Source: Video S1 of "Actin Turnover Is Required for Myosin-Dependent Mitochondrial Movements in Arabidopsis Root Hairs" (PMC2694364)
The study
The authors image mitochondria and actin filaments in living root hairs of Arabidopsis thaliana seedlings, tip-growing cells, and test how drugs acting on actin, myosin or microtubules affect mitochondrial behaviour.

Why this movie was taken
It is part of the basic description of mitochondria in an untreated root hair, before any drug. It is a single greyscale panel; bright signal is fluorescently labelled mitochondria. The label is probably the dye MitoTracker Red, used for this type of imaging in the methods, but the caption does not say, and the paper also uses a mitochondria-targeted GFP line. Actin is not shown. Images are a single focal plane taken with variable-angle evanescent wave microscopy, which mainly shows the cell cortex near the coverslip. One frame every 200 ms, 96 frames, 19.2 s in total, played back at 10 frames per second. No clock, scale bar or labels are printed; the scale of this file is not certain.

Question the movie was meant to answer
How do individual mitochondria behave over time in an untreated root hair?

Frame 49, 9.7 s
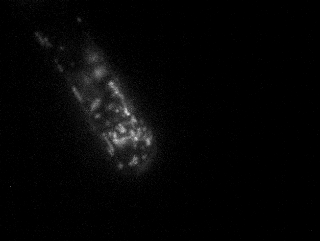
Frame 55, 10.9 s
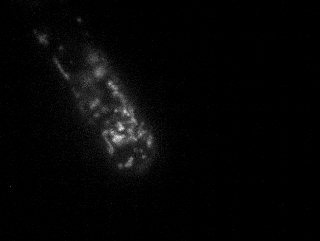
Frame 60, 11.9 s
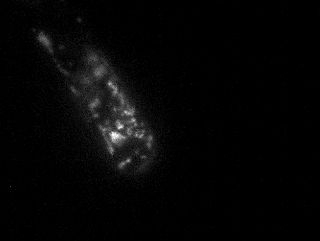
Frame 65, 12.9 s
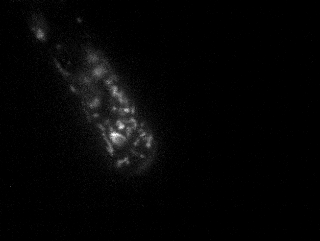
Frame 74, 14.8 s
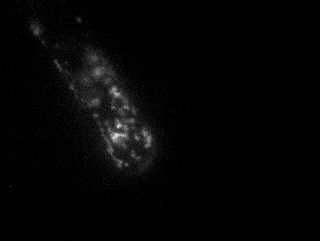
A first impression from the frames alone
Four successive mitochondrial runs on one flank, all away from the tip, past residents that stay put. Seen: runs start at about 9, 13.3, 15.0 and 17.8 s. All go away from the tip along the same narrow path, while small resident mitochondria keep their places. Before about 9 s this flank shows only slow drift in the same direction. Known: plant myosin XI carries organelles along actin bundles. Inference: a cortical bundle of uniform polarity that is loaded intermittently would give this pattern; bulk streaming would be expected to displace the residents too. Return traffic must run in another plane or on another flank.

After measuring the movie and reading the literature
One-way mitochondrial traffic along one root-hair edge
Along one edge of a single root hair, all 12 motion streaks detected in 19 seconds ran away from the tip, past one or two mitochondria that stayed put, which fits the source paper's own statement that each actin track carries mitochondria in one direction only.

Mitochondria in root hairs ride along actin cables, so the question is whether one edge of this hair is a one-way track. The tests that would settle why, namely actin imaging and inhibitors on this flank and a longer recording, cannot be run on these files. What can be settled is what moved.

A kymograph along the left flank, read by a detector that does not favour a direction, gives 12 baseward streaks and 0 tipward. Reversing time gives 0 and 12, and shuffled frames give a few each way. These streaks come from roughly six to nine mitochondria in one hair over 19 s. Injected tipward runs of 15-20 grey levels were recovered in 55-75% of trials but only 7 of 40 at 10 levels, so faint return runs could be missed. Stage drift is excluded by a spot that moves under 1 px.

Several measurements go against the first reader. Run 1 is already moving at 7.5 s, and fainter streaks accompany the four listed runs. Before 9 s, two discrete mitochondria travel 22-35 px baseward at up to 9 px/s, more than slow drift. Of four residents, one (s~75) is clearly fixed and one (s~63) probably so; one (s~47) cannot be separated after a mover reaches it, and one (s~110) creeps baseward and seems displaced when run 1 passes. The reader's own refutation, residents drifting with the travellers, is thus met in part.

The best reading (inference, about 70%) is myosin transport on a cortical bundle of uniform polarity that is joined now and then. Bulk flow with tethered residents (about 25%) remains possible, though speeds from about 1 to 25 px/s in one strip argue against simple flow. Return traffic is only partly located: tipward tracks occur on the far side in the subapex, but that side's shank is weakly baseward.

Video S2 repeats the sorting in part. Two of three strips have a clear and opposite direction, one has none, and none is as one-sided as this flank. Video S3 is too small a crop to test.

The source paper already draws the central conclusion from Video S2: acropetal and basipetal movement occur on distinct filaments, with direction unchanged along each. It also describes Videos S1 and S2 as containing moving, wiggling and immobile mitochondria. Its figures and table plot speed, not direction, for untreated hairs. A later study I opened in part discusses circular bundles along both sides and uniform polarity within a bundle. What remains new is a count on one flank: real, but ordinary.

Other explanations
1. Bulk flow along the flank with tethered residents: about 25%. For: all 12 streaks agree, slow creep has the same direction, and the s~110 resident seems carried on when run 1 passes. Against: simultaneous very unequal speeds (about 1 to 25 px/s) in one strip and the fixed s~75 mitochondrion. A tether would hold it in flow, so not excluded; flow and motor transport can coexist.
2. Actin retrograde flow or conveyor belt: about 3% for the runs, possible for the creep of about 1 px/s. Against: unequal speeds on one path. Untested without actin.
3. Stage drift, growth or focus sweep: under 2%. Static spot moves under 1 px.
4. Chance agreement on an unbiased track: low. 6-9 mitochondria all one way would be about 0.5^6 to 0.5^9 if independent, which they need not be (inference); one flank was picked after looking.

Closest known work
Nearest: PMC2694364 (the source, opened): same cell type, one direction per actin filament, mixture of moving and immobile mitochondria. Differs: stated for Video S2 with actin imaged and no counts. 
PMC3953408 (opened by passages): Arabidopsis root hairs, circular actin bundles along both sides of the periplasm as tracks for mitochondrial turnaround; cites Tominaga et al. (not opened) for uniform polarity within a bundle and opposite polarity of transvacuolar and subcortical bundles. Same: one-way tracks explained by polarity. Differs: focus on the turn near the tip. 
PMC13680970 (abstract only): organelle-organelle or hydrodynamic effects on plant organelles, relevant to the flow rival.
Left as new: only the count on this one flank (12:0 streaks in 19 s) and runs passing a fixed mitochondrion.

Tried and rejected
Matched-filter line scan: gave weak tip scores within the shuffled range and failed its own injection test, so not used as evidence either way. Greedy ridge tracking: jumped to residents for runs 1-3, replaced by line refinement from hand-chosen starts, then by the direction-neutral streak detector. Micrometre conversion: not made, file scale uncertain (74 nm pixels in Methods). Simple rotation with the far flank all tipward: rejected. 'Two residents certainly fixed': narrowed to one clean and one probable after a check.

